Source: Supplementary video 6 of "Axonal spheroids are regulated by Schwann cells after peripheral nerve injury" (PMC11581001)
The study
The authors cut the posterior lateral line nerve of living, anaesthetised 3-day-old zebrafish larvae with a laser and film the cut axons. They follow axonal spheroids, calcium-rich focal swellings that form along degenerating axons, and test whether Schwann cells, the glia that ensheath these axons, affect them.

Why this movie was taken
It is the vehicle-control half of a pair; in the other larva Schwann cells are killed with Ronidazole. This larva carries sox10:Gal4;UAS:NTR-mCherry but received no Ronidazole, so its Schwann cells should be present. One panel shows neuronal HuC:GCaMP6s, a calcium sensor that brightens as calcium rises; the display looks inverted, so darker means more signal. Schwann cells are not visible in this channel. Spinning-disk confocal, maximum projection of 1 µm slices, anterior/posterior running left/right, distal to the cut (about 150 to 250 µm if cropped as in the analysis). Clock in h:mm:ss, from 0:05:00 to 5:00:00, about 5 min per frame. Scale bar 10 µm.

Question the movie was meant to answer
With Schwann cells present, what happens over time to the calcium signal and shape of the cut axons and any spheroids on them?

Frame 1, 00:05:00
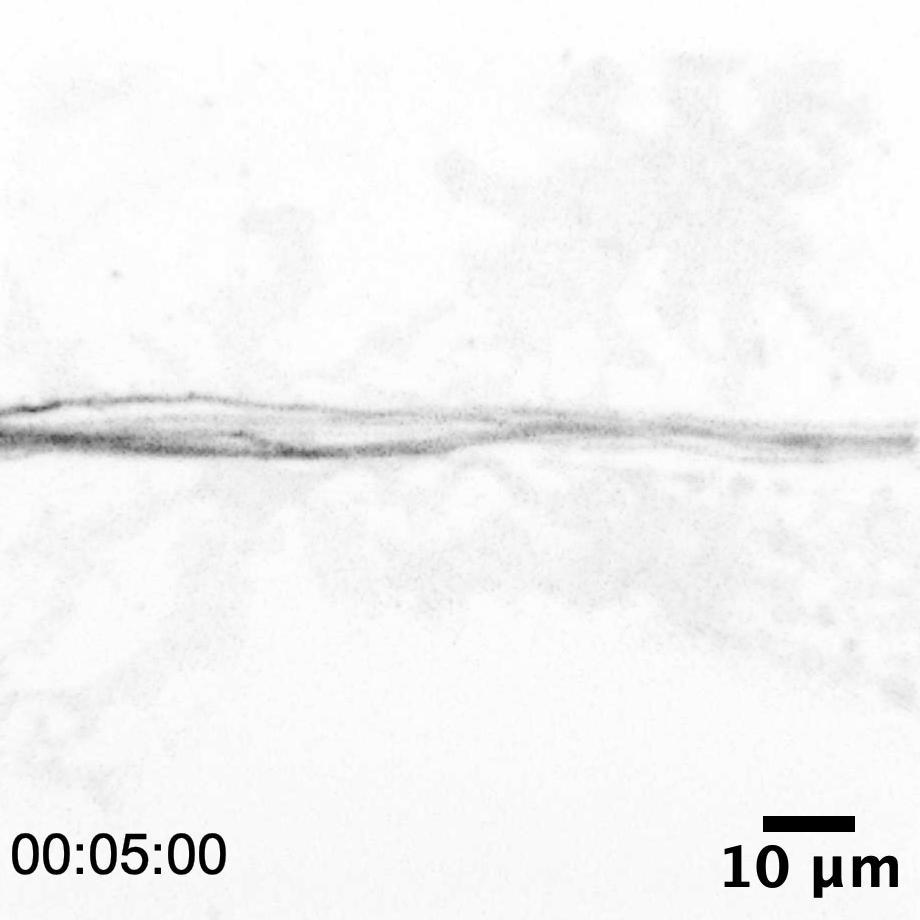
The posterior lateral line nerve is a bundle of sensory axons that carry hair-cell signals from neuromasts along the trunk to the hindbrain. Their cell bodies sit in a ganglion behind the ear, and Schwann cells, present here but unseen in this channel, ensheath them. A laser cut strands the distal axons from the soma that supplies survival factors such as NMNAT2. In other severed axons, losing NMNAT2 lets SARM1 destroy NAD+; energy then fails, calcium enters, and calcium-activated proteases take apart the cytoskeleton. The experiment asks how calcium and axon shape change on the way to that end when glia are present.

At this early time the severed axons are still structurally whole. They run as smooth, unbroken fibres in a main bundle, with a finer strand separated on one side and rejoining it further along, and no rounded calcium-rich spheroid stands out. GCaMP6s signal is moderate and spread along the axons, so calcium is not focally concentrated. The stronger stretches probably reflect several axons overlapping, since the projection sums up neither calcium nor axon number cleanly. The axons are probably in the latent phase before fragmentation, although one frame cannot show whether calcium is at rest or still settling after the cut.

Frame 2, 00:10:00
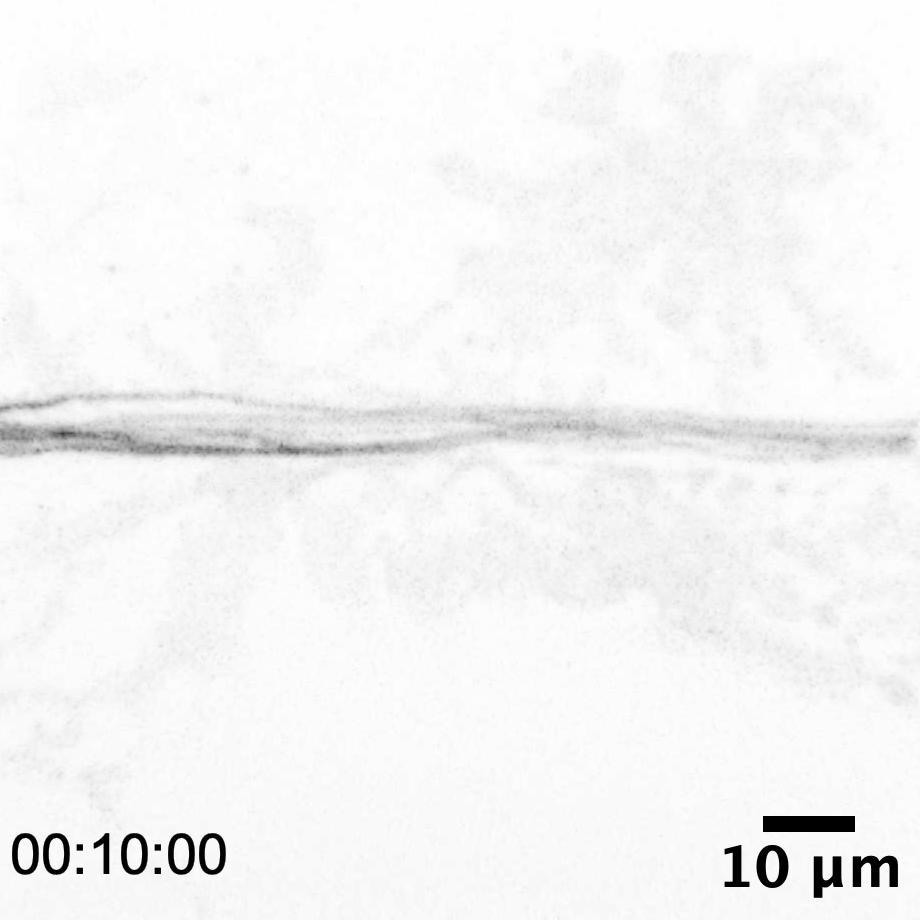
The severed axons stay intact and form no spheroids over these five minutes, so they still appear to be in the latent phase. Every strand remains continuous, including the thin one running apart from the main bundle, and none shows beading or a rounded calcium hot spot.

GCaMP6s signal is already falling, and not equally in all axons: it drops by about two-fifths at the peak of the separate strand but only by about 10 to 20% across the nerve as a whole. That fits axonal calcium settling after a brief injury-evoked rise, with pumps and exchangers still working because the stranded axons have not yet run out of ATP. In cultured mouse sensory axons, an early calcium peak near the cut likewise returns to normal long before the terminal rise (PMC8612704). The weak signal of the overlying skin is unchanged, so bleaching does not explain the fall, although a small shift in focus could still contribute for a strand this thin. The slightly darker short stretches follow the fibres rather than bulging from them, and so look more like overlapping axons than early spheroids.

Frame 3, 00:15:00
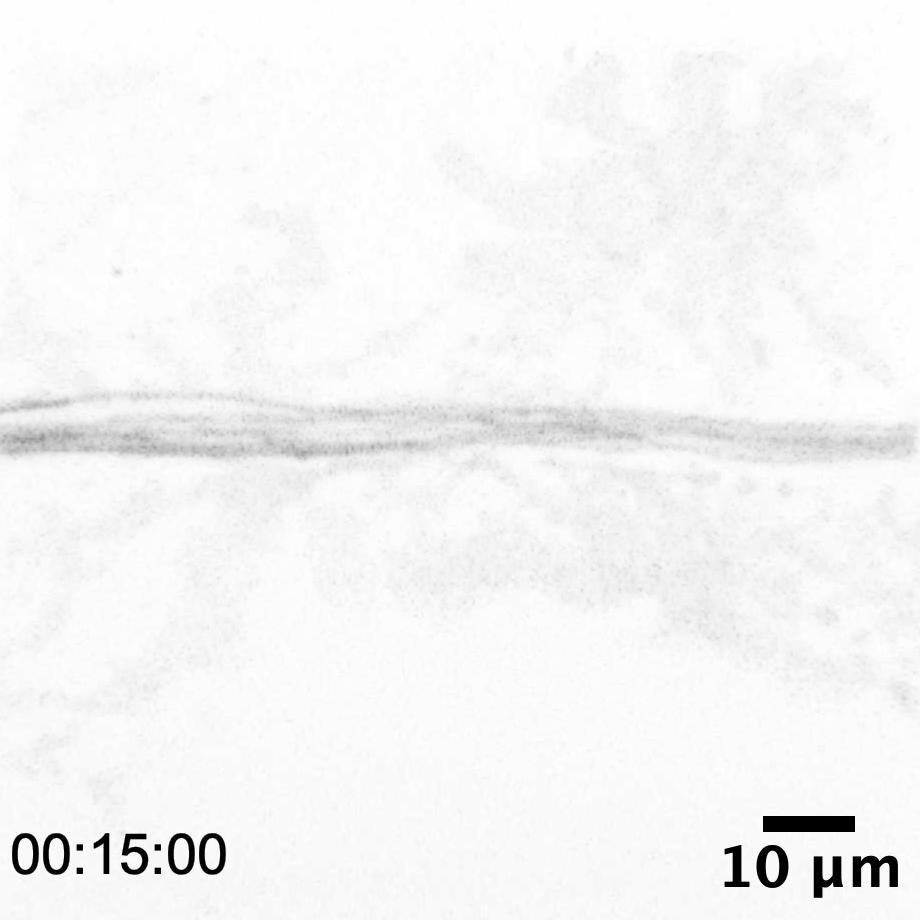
The severed axons remain whole and free of spheroids at 15 minutes, so the latent phase appears to continue. Both the main bundle and the separate strand are continuous and smooth in outline, with no swelling or break.

GCaMP6s signal has weakened again, mainly in the stretch nearest the cut, where the signal summed across the nerve is about 30% lower than five minutes ago; the half nearer the tail has barely changed. A second drop in the same direction, strongest toward the injury, makes settling after the cut more plausible: with ATP still available, membrane pumps, exchangers and internal stores could be clearing calcium that entered there. The fibres look blurred sideways, but blur only spreads signal and would not lower the sum across the nerve, so it is not the main cause. My earlier reading of those stretches as axon overlap is now less secure, because overlap alone should not fade. Calcium shows no sign yet of the late rise expected before fragmentation.

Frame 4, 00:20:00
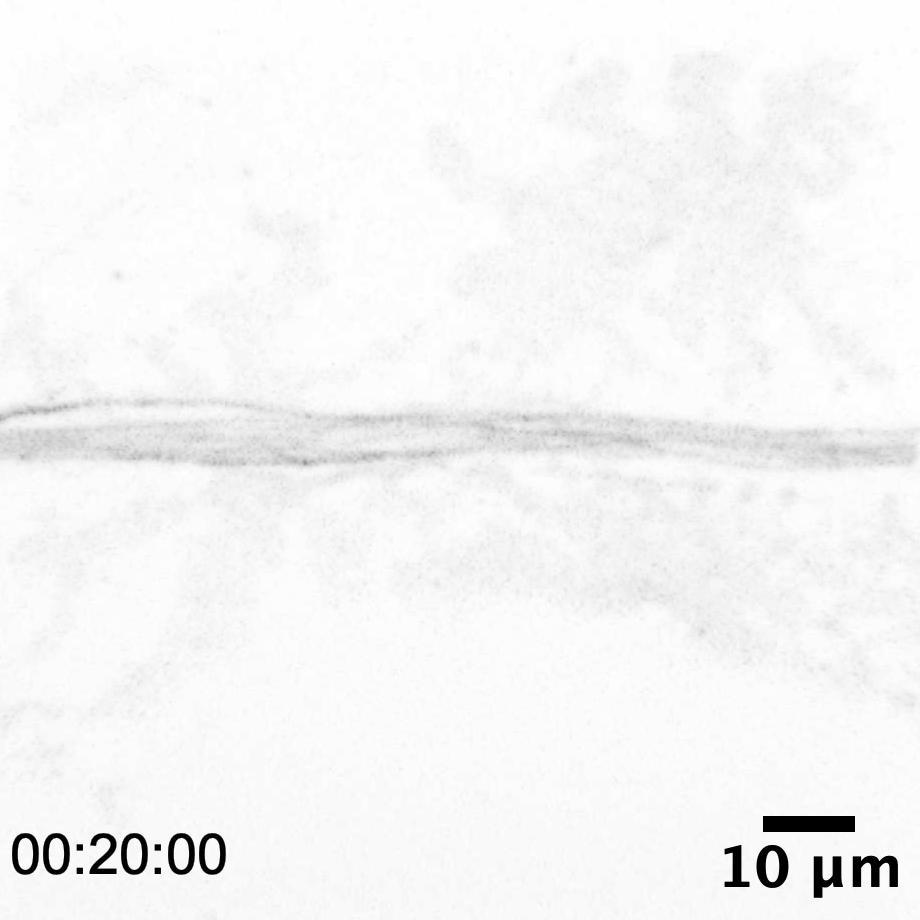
The severed axons are still in the latent phase at 20 minutes, unbroken and without spheroids, while calcium seems to keep settling in some of them. GCaMP6s signal has fallen again in the main bundle, mostly in the anterior stretch nearer the cut, yet the separate strand beside it keeps its signal and looks sharper. The fibres are crisper than five minutes ago, so sideways blur no longer explains the decline well, and bleaching should have dimmed both together. Axons in one nerve may therefore be clearing calcium at different rates, although a small change in focal depth could also favour one strand over the other.

One small calcium-rich point on the edge of the bundle, where fibres converge, was already there at 15 minutes and has not swollen. It is probably overlapping fibres or a minor varicosity, and would count as an early spheroid only if it enlarged and rounded up.

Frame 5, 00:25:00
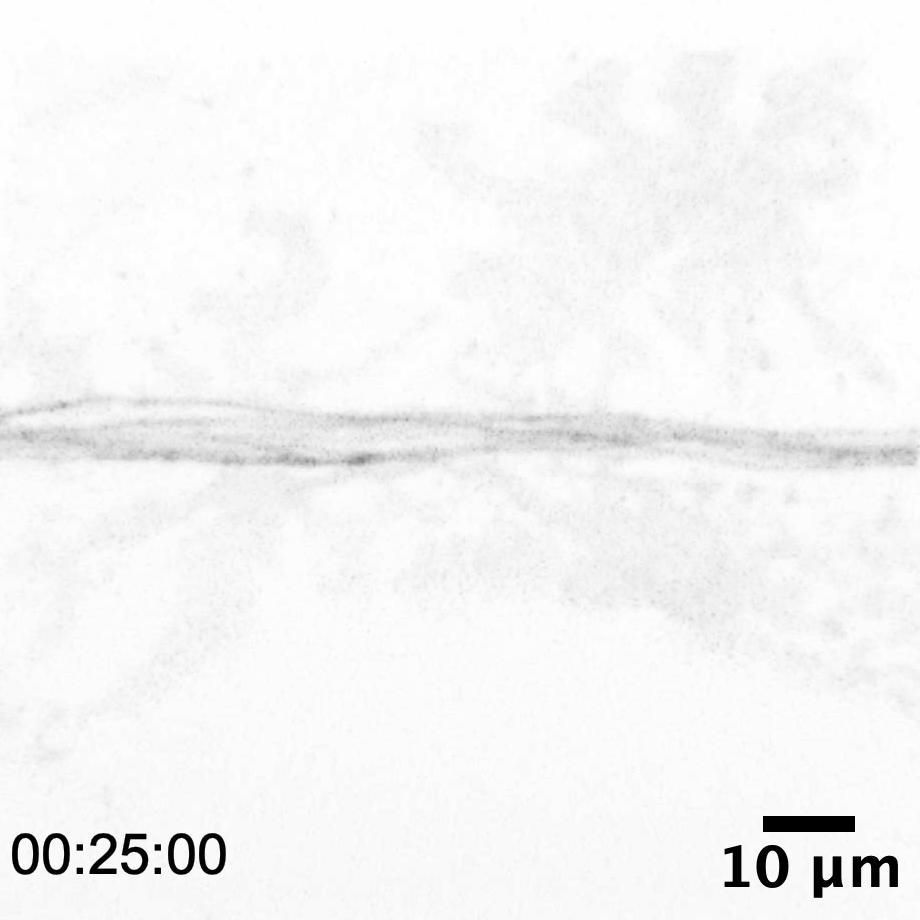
The severed axons remain continuous at 25 minutes, but calcium may be starting to concentrate locally in one or a few of them. Along the bundle edge away from the separate strand, GCaMP6s signal has strengthened over a long stretch and is strongest in a short patch about 2 to 3 µm long. The patch lies roughly 6 µm posterior to the small point I noted earlier, so that point has not simply enlarged in place; whether it moved or a new site appeared cannot be told at this interval.

The patch is elongated along the fibre and barely bulges, so it is not yet a clear spheroid. A local calcium entry or release that outpaces clearance could produce it, perhaps at a varicosity, but so could fibres overlapping as the bundle shifts, since its strands are now better separated. The fading of calcium signal no longer holds throughout the bundle, which weakens the idea of steady settling.

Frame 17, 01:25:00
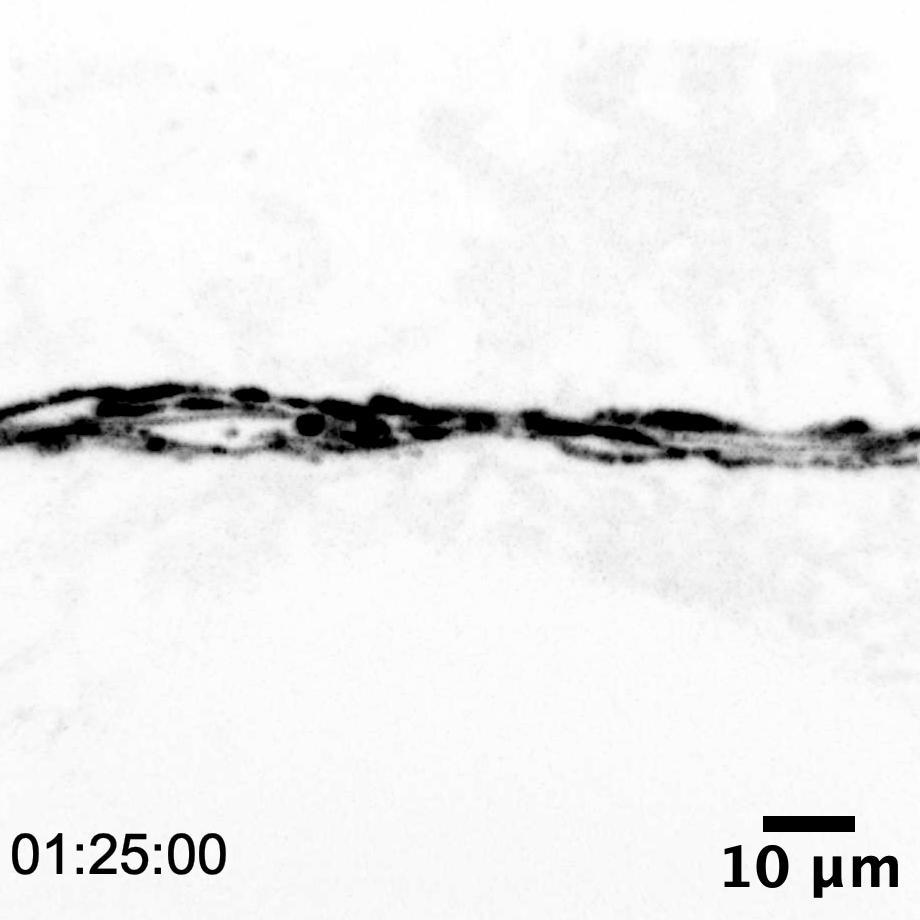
The latent phase ends axon by axon: severed axons lose calcium control and swell into spheroids in successive waves. One or a few fibres fill with GCaMP6s signal along the nerve between 0:30 and 0:40 and carry the first spheroids by 0:45, which have mostly shrunk or dimmed by 0:50. A second axon is high in calcium yet smooth across the field at 1:00. By 1:05 its path holds separate swellings up to about 9 µm long, while the once-separate strand stays smooth and weak. A third brightens from 1:10, fills by 1:15 and is beaded by 1:20; the separate strand itself fills only by 1:25. Thin, weaker fibres still remain, partly toward the tail.

In each wave the rise along the fibre comes before its swellings. This staggering suggests each axon reaches failure on its own schedule, probably as NAD+ and ATP run out and calcium entry exceeds pumping. In mouse sympathetic axons, spheroid growth needs actin and Rho remodelling and is suppressed by added NAD+, but proceeds without SARM1 (PMC7508847), so swelling may not need the full SARM1 programme. Swollen segments also hold more sensor, so signal there overstates calcium concentration. Many spheroids are still joined by thin processes, but gaps along some fibres suggest that local breakup has begun.

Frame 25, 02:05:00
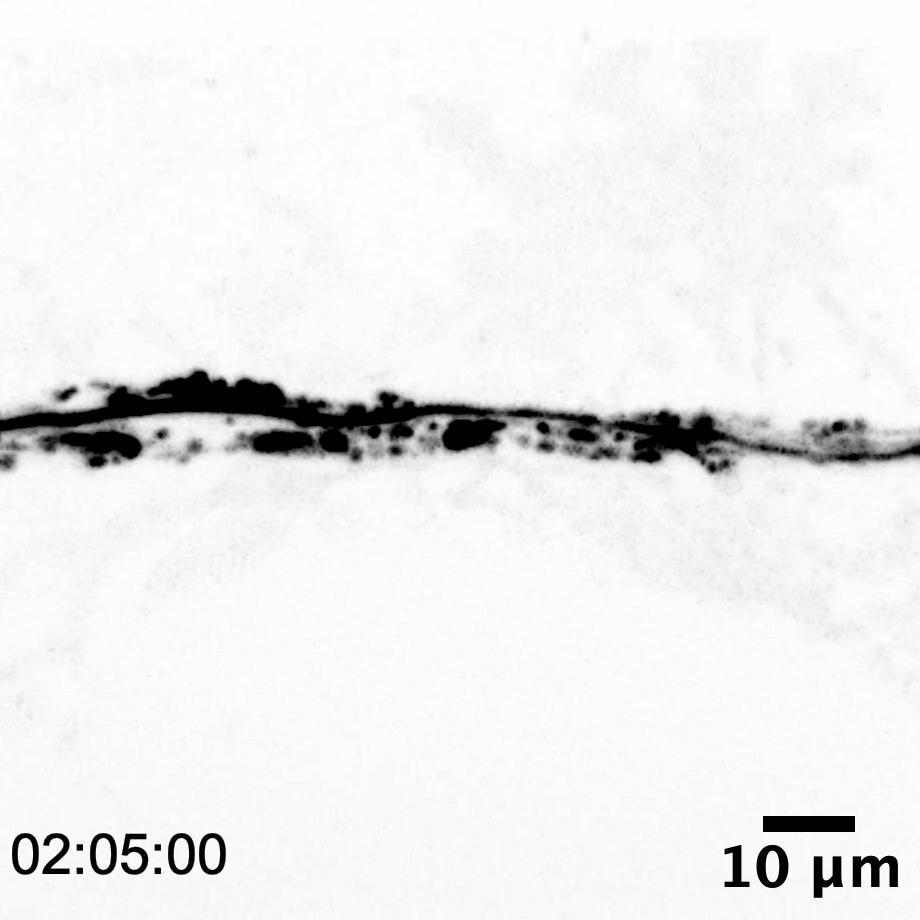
Fragmentation is now under way, and axons that had held out are failing one at a time. Axons that swelled earlier have broken into clustered spheroids and small separate bodies by 1:45. A weak strand on the edge of the nerve opposite the once-separate fibre then fills with calcium and is already thickening into segments at 1:50. By 2:05 it is a row of mostly isolated bodies up to about 9 µm long. Another axon begins to brighten at 1:55, when its stretch nearer the cut is strong and the stretch toward the tail still faint; it is high across the field at 2:00 and still smooth and unbroken at 2:05.

In both, calcium rises along the axon before visible breakup, which fits calcium-activated proteases cutting the cytoskeleton, though this movie cannot show them. The last axon hints that calcium spreads from the cut side, but five-minute sampling and overlapping debris leave this uncertain; in other zebrafish lateral line axons, fragmentation is sometimes synchronous and sometimes advances in jumps (PMC3780720). The bodies keep strong GCaMP6s signal, so they still hold sensor and calcium, probably behind resealed membranes. Schwann cells may shape or clear them, but are not visible here.

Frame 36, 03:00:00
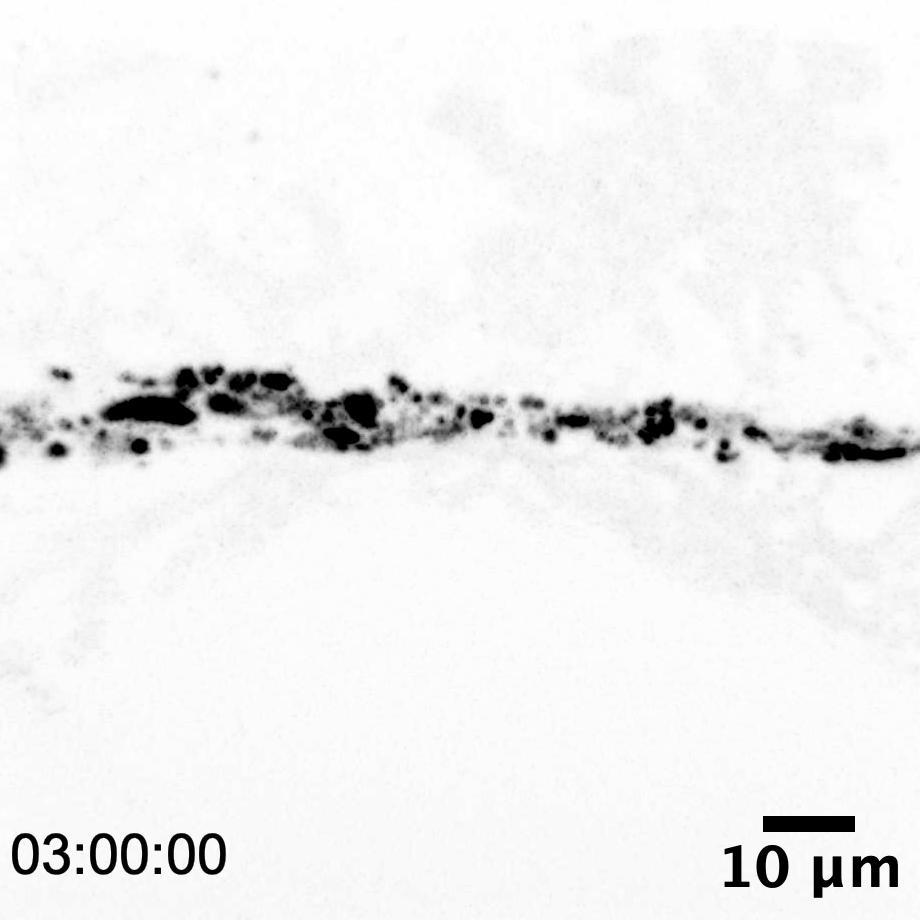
The last visibly intact axon has now broken up, and the nerve is entering the stage in which its fragments lose their signal. The fibre that was smooth and continuous at 2:05 is still unbroken at 2:10, has gaps by 2:15 and is replaced by separate bodies by about 2:25. It therefore breaks within about 15 to 20 minutes of filling with calcium, so high calcium again preceded breakup. Its anterior stretch probably gives rise to a spindle-shaped body, about 10 µm long, that then persists to 3:00, while most neighbours are smaller and rounder. Severed axons thus yield fragments of very uneven size.

The area of strong GCaMP6s signal has roughly halved since 2:05. Much of the row of bodies on the edge opposite the once-separate strand is gone; one lobed cluster there held its signal until 2:50, then shrank by 2:55 to small bodies and haze. My suggestion that resealed bodies retain calcium and sensor therefore holds only for a time. The cluster may have ruptured, lost calcium, moved out of the imaged volume or been engulfed, since acidic phagosomes quench GCaMP6s; Schwann cells or macrophages could do this, but neither is visible.

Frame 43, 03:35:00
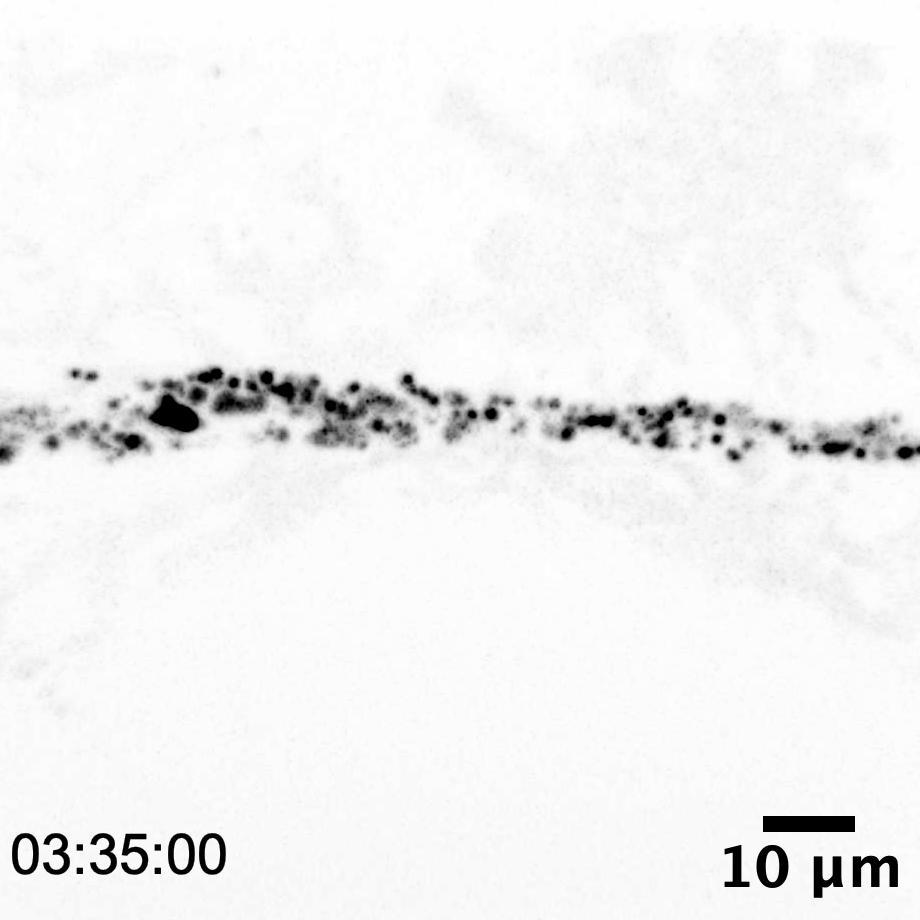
The axon fragments are breaking down into smaller, weaker pieces one by one, with no intact fibre left. Two large neighbouring bodies in the anterior half lost their strong GCaMP6s signal in turn: one was mostly granular haze by 3:15, while the other had rounded up, then dispersed by 3:25. The oval fragment beside the spindle-shaped body also dimmed by 3:15, yet a weak patch remains there at 3:35. Such residues make my earlier suggestion of drift out of the imaged volume less likely as a general explanation. Membrane rupture and leakage, further fragmentation, or engulfment and acid quenching all still fit.

The spindle-shaped body shortened from about 10 to 5 µm, mainly by drawing in its anterior end, and thickened slightly. With little cytoskeleton left to hold it long, membrane tension probably rounds it, though its smaller projected area suggests it may also be losing material. Toward the tail, an elongated body has split into a row, while many fragments about 1 µm across keep their signal, so clearance is incomplete.

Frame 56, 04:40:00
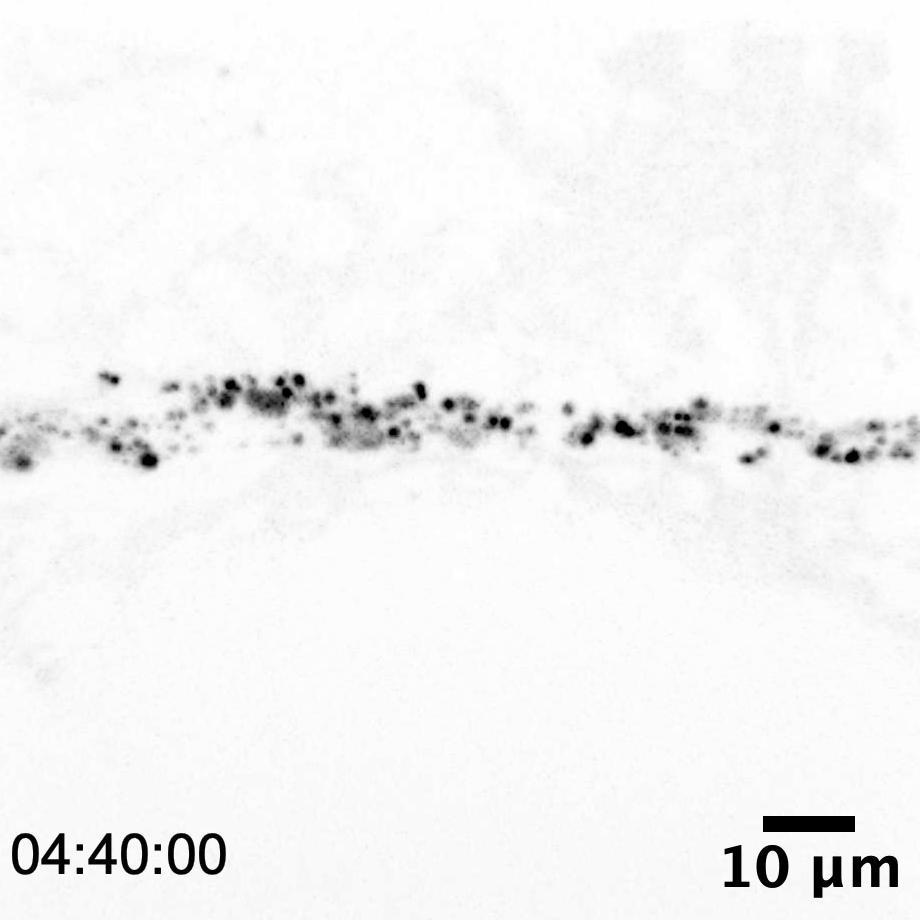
The axon debris has lost its last large body and now consists of small fragments and faint patches, which persist along the old nerve path. The spindle-shaped body that held strong GCaMP6s signal at 3:35 breaks down where it lies: it is lobed at 3:40, has shrunk to about 4 to 5 µm beside smaller round bodies at 3:45, and by 3:50 only a group of small bodies marks its site. Breakup into smaller pieces, with some loss of calcium or sensor, therefore fits better than removal from the imaged volume, although engulfment of some pieces remains possible.

Most of what remains is about 1 to 2 µm across, and many of these fragments keep their relative positions from 4:20 to 4:40, so breakdown looks slower over these 20 minutes. A dimming of the whole nerve at 4:20 reverses by 4:25 and so is probably a change of focus; the dimmer look at 4:40 deserves the same caution. Small bodies may outlast large ones because they are mechanically more stable once resealed, but that is a guess. The diffuse patches could be leaked or partly digested material, perhaps inside Schwann cells or macrophages. Persisting signal shows that sensor remains, not that these fragments are still alive.

